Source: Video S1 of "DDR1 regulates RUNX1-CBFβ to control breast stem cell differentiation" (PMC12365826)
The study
The authors seed single primary human breast epithelial cells, from reduction mammoplasties of healthy women, into 3D hydrogels (collagen I, laminin, fibronectin, hyaluronic acid). They follow what the cells produce and test what signalling by the collagen receptor DDR1 and the transcription factor RUNX1 does in it.

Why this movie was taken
It is part of the basic description of the culture model, with no inhibitor mentioned. Cells were labelled with the tracking dye Cytopainter Green, seeded at 100 cells per 20 µl gel drop, and imaged live on a confocal microscope in brightfield and with a 488 laser (4× objective, 2.5× zoom, nine z positions). The frames seen are greyscale brightfield, single panel. Images were taken every 30-45 min for 18-21 days, starting just after medium was added to the set gel; the interval between movie frames is not stated. Printed text gives the day and a stage name; the last frame reads day 18. No scale bar is visible in the frames seen.

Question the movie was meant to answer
What does a single seeded breast cell do in the gel over about three weeks, and how do it and any progeny move, divide and change shape?

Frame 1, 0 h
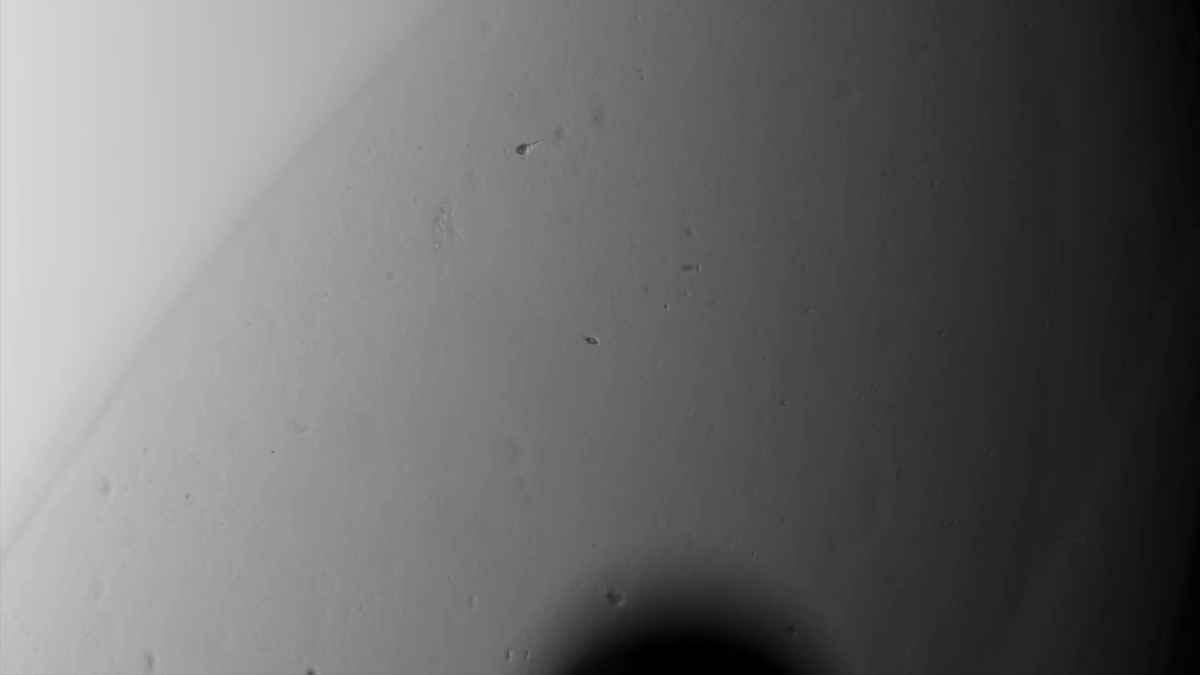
In the breast, epithelial cells line branching ducts that end in lobules, with an inner luminal layer and an outer basal, contractile layer lying against basement membrane and collagen-rich stroma. Stem or progenitor cells are thought to maintain both layers. Here that architecture has been taken apart: single cells, cut off from neighbours, sit in a gel of collagen I, laminin, fibronectin and hyaluronic acid. They can grip this matrix through integrins and sense its collagen through DDR1, and cells like these can usually remodel it by pulling and by secreting proteases. The movie tests whether one such cell, without inhibitor, can survive, move, divide and rebuild organised tissue over about three weeks.

At the start, no multicellular structure is visible. The gel drop, whose curved edge borders the medium, holds only a few small, widely separated bodies, as expected from 100 cells per 20 µl. The two clearest are probably single cells: one is compact, while the other has a thin tail that could be an early protrusion or attached debris. Brightfield alone cannot separate every living cell from debris, nor a stem cell from a committed one. Only later growth will show which bodies are alive and able to found a colony.

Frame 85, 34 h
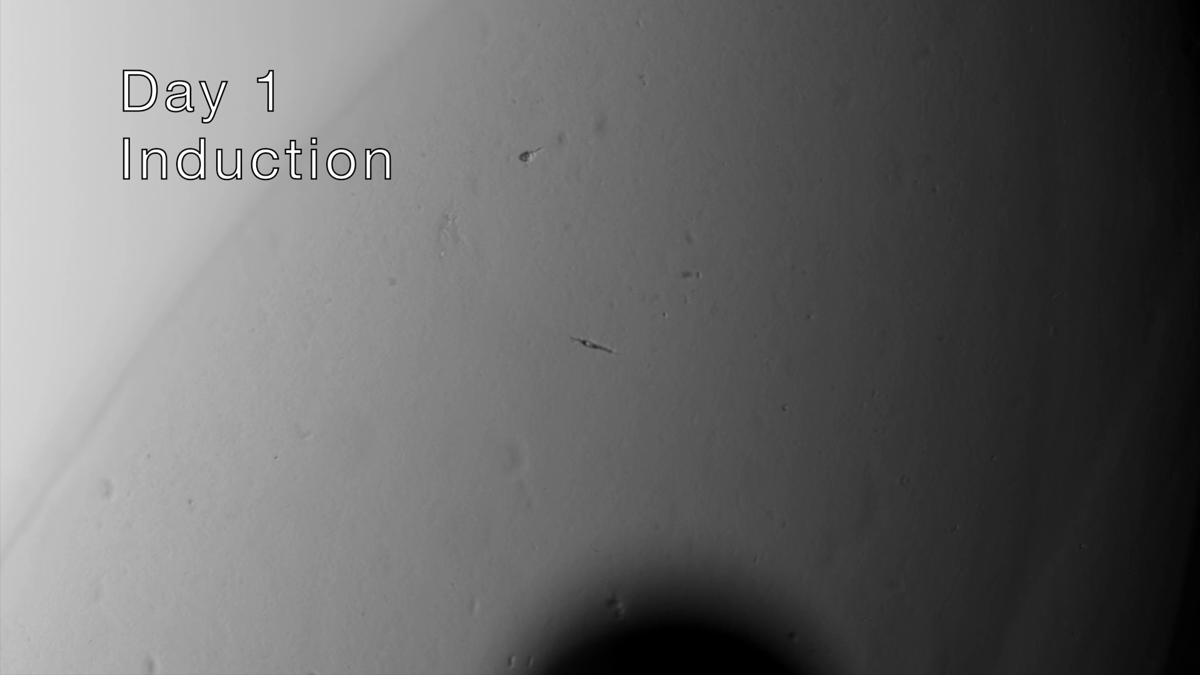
The central cell is alive and has begun to engage the matrix. Its body stays compact for roughly the first 11 h, but it is already probing: hair-thin processes appear from about 7 h and lengthen by 11 h. Between 12 and 29 h it throws out longer processes, changing their number and direction, and by 34 h it is a thin spindle with opposite ends drawn out, about three times its starting length. It shifts back and forth by about a body length but ends near where it began, so it is probing more than migrating. The slow start probably covers recovery from dissociation and building of adhesions. Actin-driven protrusions would then grip collagen through integrins, and myosin tension along fibres could stretch the cell into a bipolar shape. DDR1, whose response to collagen is known to be slow and sustained (PMC3979393), may contribute, but nothing here reports it.

No division is clear. The tailed body keeps the same form and its place among nearby specks, so its tail now looks less like an active protrusion; it may be dead, quiescent or debris.

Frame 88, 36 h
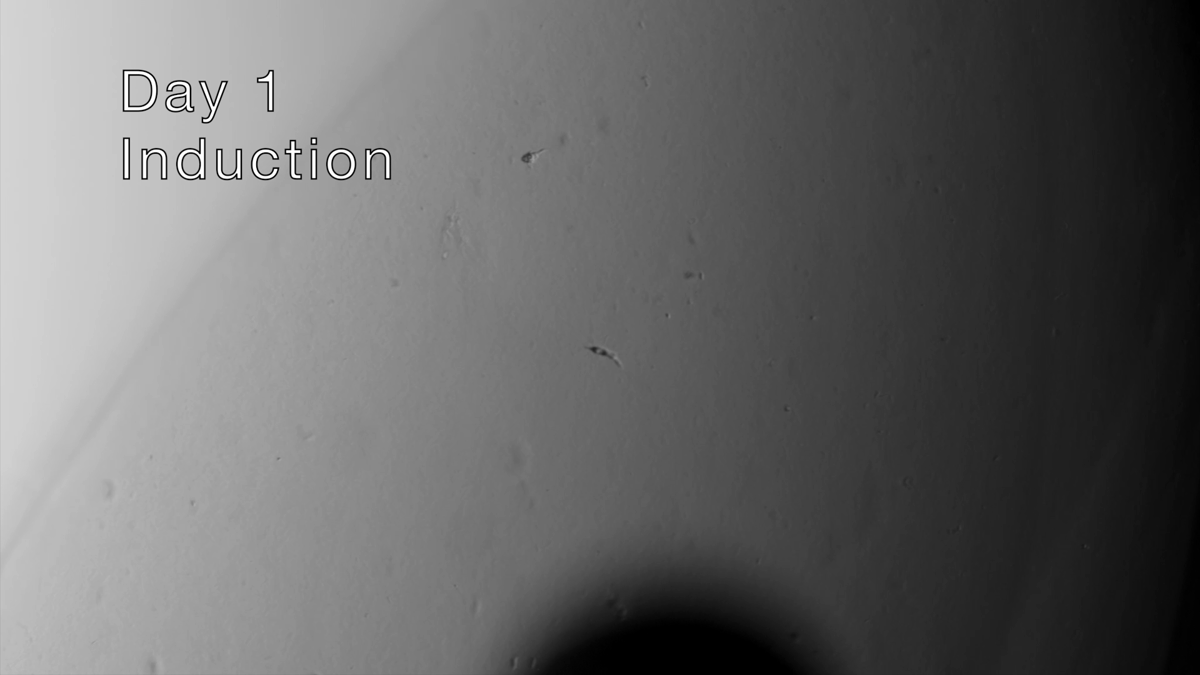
The central cell keeps remodelling its grip on the gel and stays elongated, so the spindle seen at 34 h was one moment in a cycle of reaching and retracting. In the first hour its trailing end pulls in while the opposite tip stays roughly in place, shortening the cell by about a fifth. In the next hour that tip bends into a new direction and the body, now thicker, shifts the same way by a fraction of a cell length. This sequence fits adhesions releasing at one end while myosin contracts the cell toward the end still holding, followed by actin-driven growth or reorientation along other fibres. Tilting in depth could account for some of the shortening.

Whether this step begins sustained migration is still open. The cell's internal light and dark patches do not resolve into two daughters, so there is no evidence of division. The tailed body remains unchanged.

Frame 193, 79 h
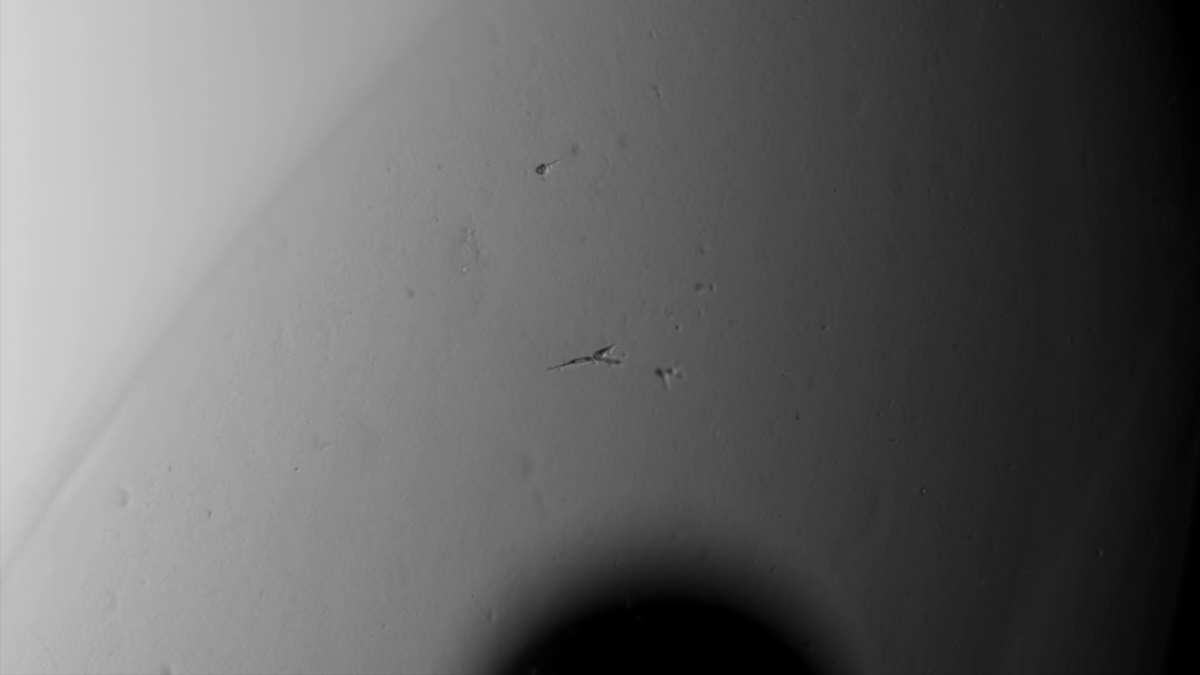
The founder divides, one daughter divides again, and the progeny spread through the collagen instead of packing into a ball. At 41 to 43 h the cell contracts but reopens as one spindle, so that looks like retraction and not mitosis. At about 56 h it pulls in every process and becomes a smooth oval. In the next image, less than an hour later, two bodies lie end to end with a cleft between them, and by 57 h the pair is nearly twice the length of the 36 h spindle. Rounding followed at once by two cells is the expected sign of mitosis and cytokinesis, although chromosomes and the moment of cleavage are not visible.

The daughter nearer the gel edge becomes branched while its sister stays a spindle, and the two slide apart, overlap and rejoin. At about 74 h the sister farther from the edge rounds up, and one image later two bodies again take its place. The outer one leaves by 76 h and by 79 h carries its own short protrusions, across a gap of about half the 36 h spindle length.

The colony therefore probably holds at least three cells, and traction on the matrix seems to outweigh any cadherin adhesion between new sisters. The tailed body only drifts with nearby specks, supporting its inactivity.

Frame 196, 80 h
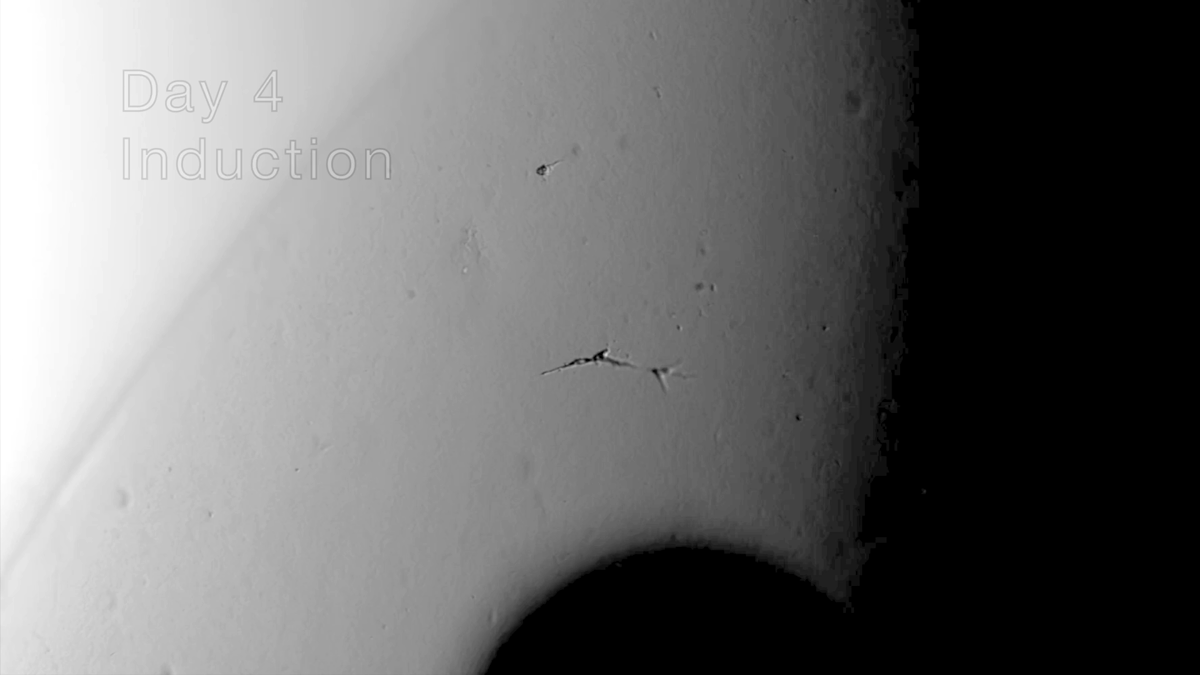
The cells that had just parted are now reaching back toward each other, so the separation seen at 79 h may be brief or incomplete. The branched group, which probably includes the departed cell's newborn sister, lengthens the process facing it until the gap falls to about half by 80 h, while the outer cell hardly shifts. That cell shows thin processes pointing away and to the side, so it is alive and gripping the gel. The closing gap comes mostly from protrusion, probably actin-driven and guided along collagen fibres, perhaps ones the cells' own pulling has aligned.

Image contrast rises sharply at this step, so a fine thread may have joined them all along, and some of the apparent growth may be better visibility. Whether the tips will touch or form cadherin junctions cannot be seen. No cell rounds up and no new division is evident. "Induction" is the authors' stage name; nothing here shows a change of cell fate. The tailed body is unchanged.

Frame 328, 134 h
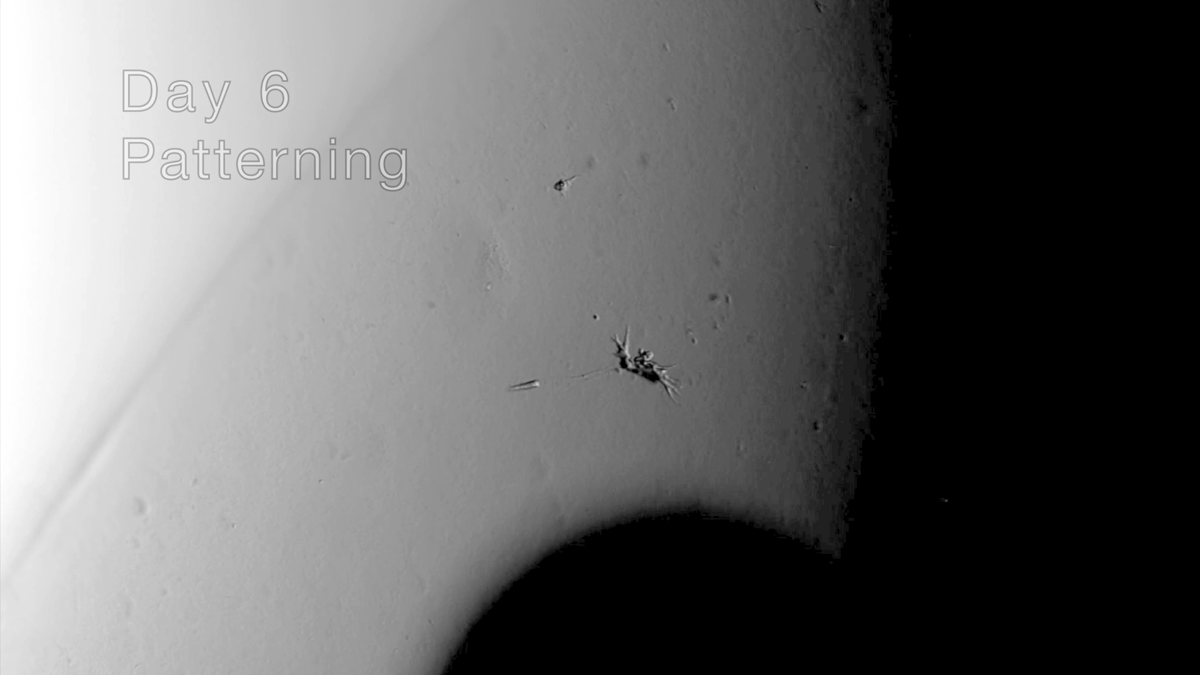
The founder's progeny become a small colony that keeps dividing, sends out its leading cells and takes them back, then abruptly gathers. By 89 h the outer cell has closed its gap and all cells form one strand. At about 96 h the end cell nearest the gel edge rounds up, and in the next image an extra body lies there and a pale-rimmed cell is moving off alone, which is probably another division. This leader returns and rejoins by about 107 h. At 116 h two leaders break off together; at 120 h one is round, one image later there are three, and two rejoin by 122 h while the third stays out until about 128 h. Rounding followed by an extra cell accounts for the added material, though cells cannot be counted exactly.

Between 107 and 126 h the connected cells form a branched, then nearly linear chain. The end far from the gel edge retracts at about 128 h and spikes grow around the node. Then, in the last image interval, the edgeward arm is lost and the colony shrinks to less than half its length, a thick cluster radiating spikes. Actomyosin contraction with cell adhesion could draw the cells together, and release of end adhesions might trigger the recoil.

The pale-rimmed body left behind is probably that arm's leading cell, stranded again, with a faint line marking the path or thread between them. No lumen or layering is visible.

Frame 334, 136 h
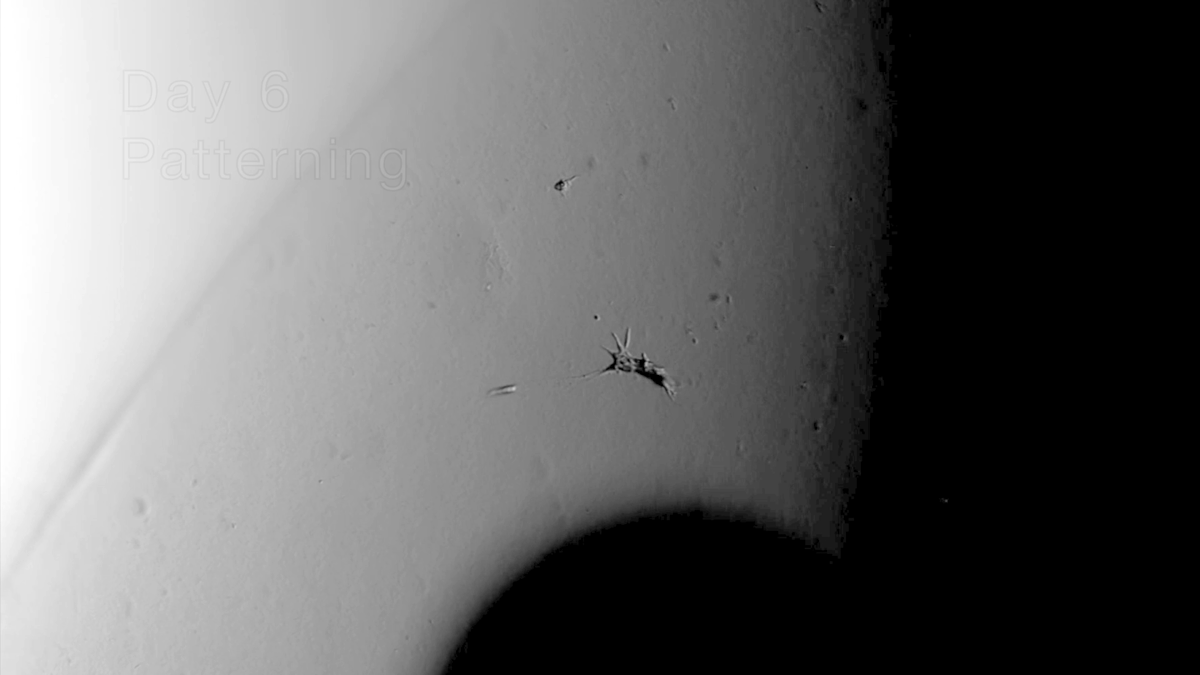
The colony stops recoiling and reaches out again, so the sudden gathering at 134 h looks like one phase of a pull-and-extend cycle. The end facing the detached cell opens into a star of longer, thicker processes, one stretching along the faint line toward that cell. The opposite end loses many of its short spikes and becomes a smoother, compact mass. Probably, actin-driven protrusions holding collagen are being strengthened at one end, while weaker ones retract and cell contacts tighten at the other. The opening frames are a held image, so the whole change falls in the later step.

The pale-rimmed body shifts away from the colony by about three quarters of its length, while specks nearby stay put. That fits a leading cell still crawling outward, as such cells did between 96 and 128 h, although local elastic relaxation of the gel remains possible. No division or lumen is visible, and "Patterning" is the authors' label: brightfield shows no luminal or basal identities.

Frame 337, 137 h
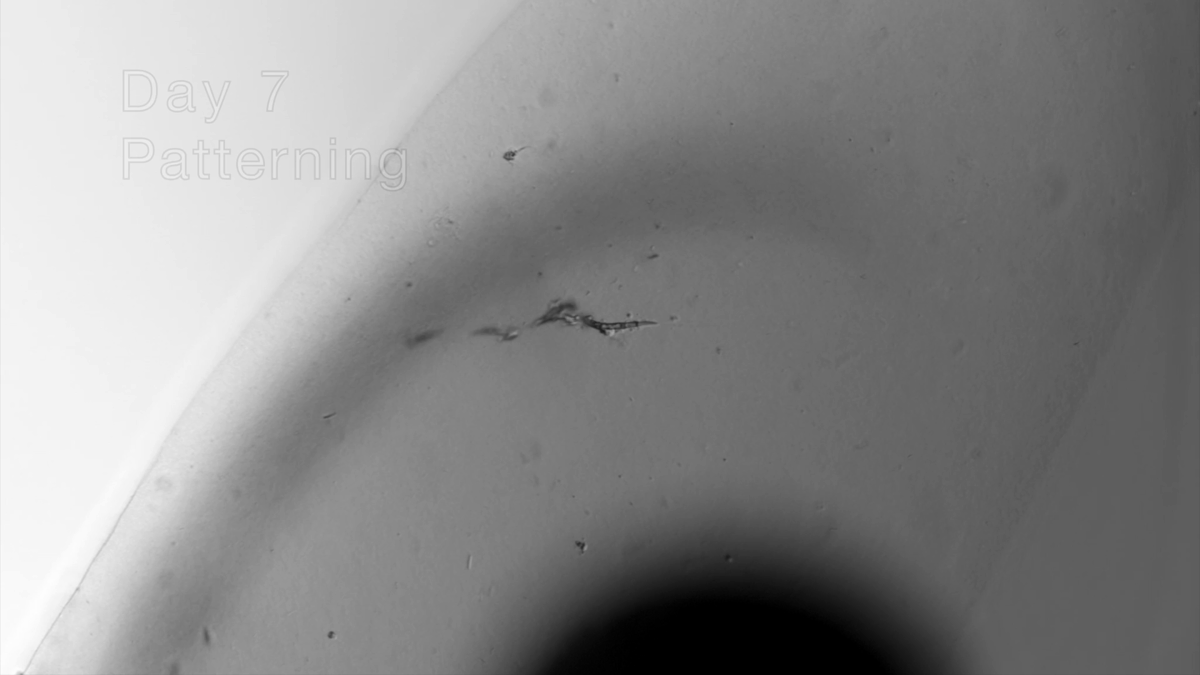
The colony now lies extended, which fits a swing back from gathering, but a break in the record hides how it got there. Field, lighting and focal depth change as the printed day turns from 6 to 7, so acquisition may have paused, and some cells may simply have come into focus. After the break, the star of spikes has given way to an irregular chain of thickened bodies reaching toward the separate cell and away from it.

The next step is continuous and more informative: the chain's span grows by roughly a quarter, partly because the edgeward cells pull away from the node and leave a gap or only a fine thread. Cells are probably sliding along collagen aligned by earlier pulling, with leading protrusions gripping fibres. Such rapid lengthening needs rearrangement and stretching more than growth, and no division is seen.

The separate cell first lies farther away, then elongates back toward the colony as the gap between them roughly halves, so leaders and followers approach each other from both sides. No lumen or layering is visible.

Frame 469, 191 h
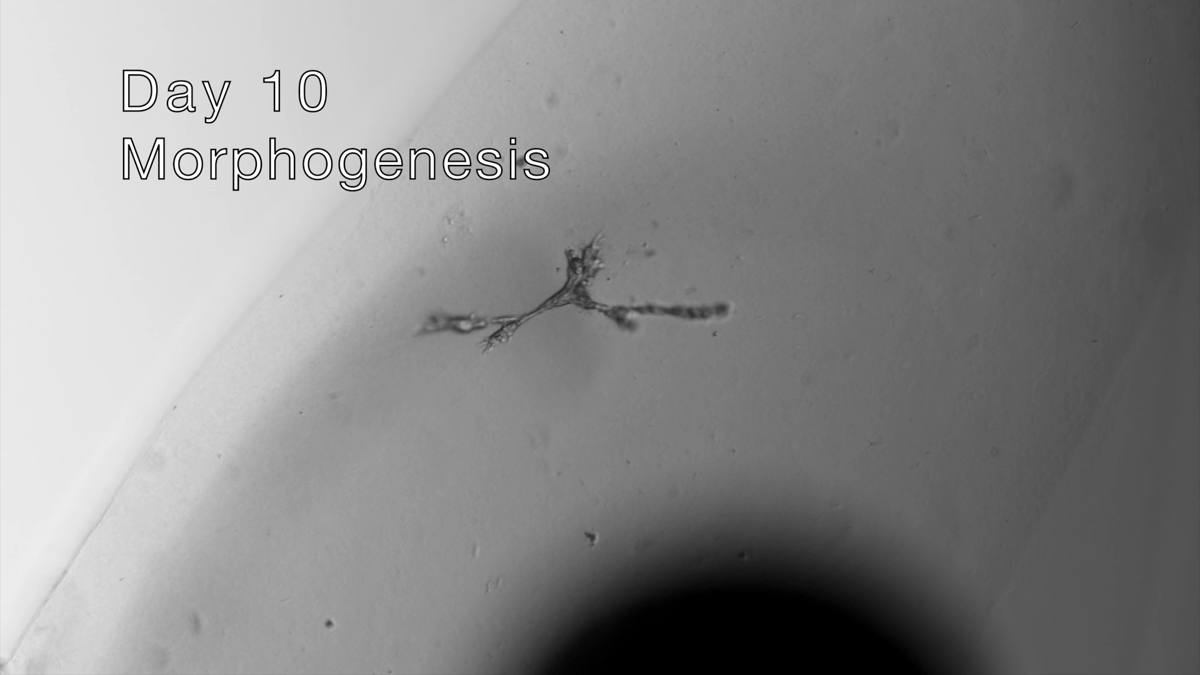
The colony is settling from a reshuffling chain into a branched structure whose layout persists while its arms grow. By 155 h a side arm rises from the central node, and it is still there at 191 h, ending in a spiky tuft. The opposite arm first breaks up, its cells standing apart at 143 h and drawing back by 149 h, then regrows longer and blunter. A smaller fork appears on the other side, and the connected structure is now over half again as long as at 137 h. Its straight, narrow central strand suggests arms pulling against each other.

Cell division probably feeds this growth. At about 169 h the end cell of the opposite arm pulls free and becomes a sphere; one image later two bodies lie there end to end, and the outer one moves on and spreads by 173 h. Another round cell in the edgeward arm at 173 h is gone in the next image, but its daughters are not resolved.

The end near the gel edge stays dynamic. The separate cell joins the colony within about an hour of 137 h, is apart at 143 h and bridges again by 146 h, with further partings later; by 191 h it has joined the arm or left focus. Neither lumen nor layering is resolved.

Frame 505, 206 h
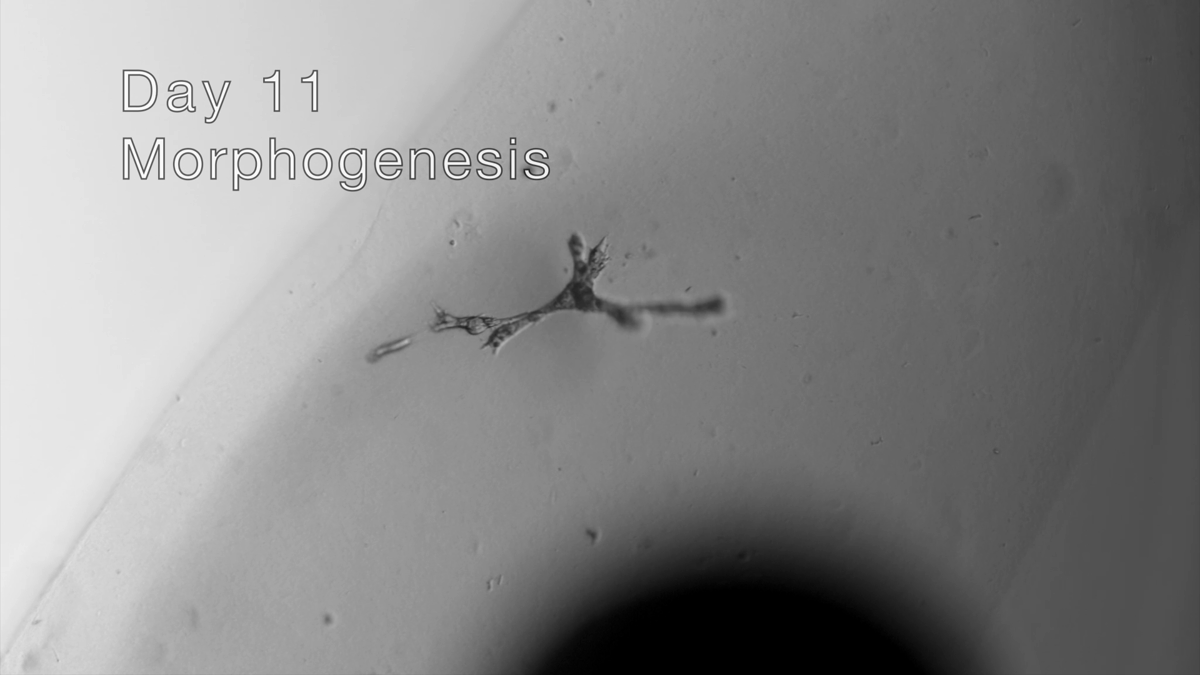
The colony is extending toward the gel edge through its leading cells while its centre matures into a forked branch. Most of the edgeward advance comes by 196 h; the tip then largely holds its position, but its link to the arm thins by 199 h, thickens into a strand by 201 to 204 h, and has a faint gap at 206 h. This leaves a pale-rimmed elongated body beyond a newly spiky arm end. Probably a leader cell pulls on collagen and followers move up behind it, until tension exceeds weak cadherin contacts. Part of that pale shape could instead be a matrix channel opened by traction and proteases.

At 196 h one cell in this arm is smooth and round beside a gap to the colony. It was already a bright-centred bulge before 191 h and is still swollen at 206 h, with thin cells now stretched along its sides. Mitotic rounding should last about an hour, so this is more likely a long-lived rounded cell or vacuole. A better candidate for division is the far arm's end, where a rounded body stands apart at 196 h and is rejoined by the next image, but no daughters are resolved.

The central tuft separates into two prongs, one blunt and one spiky, suggesting tip bifurcation. The opposite arm barely lengthens, so growth is uneven among arms. No lumen or layering is visible.

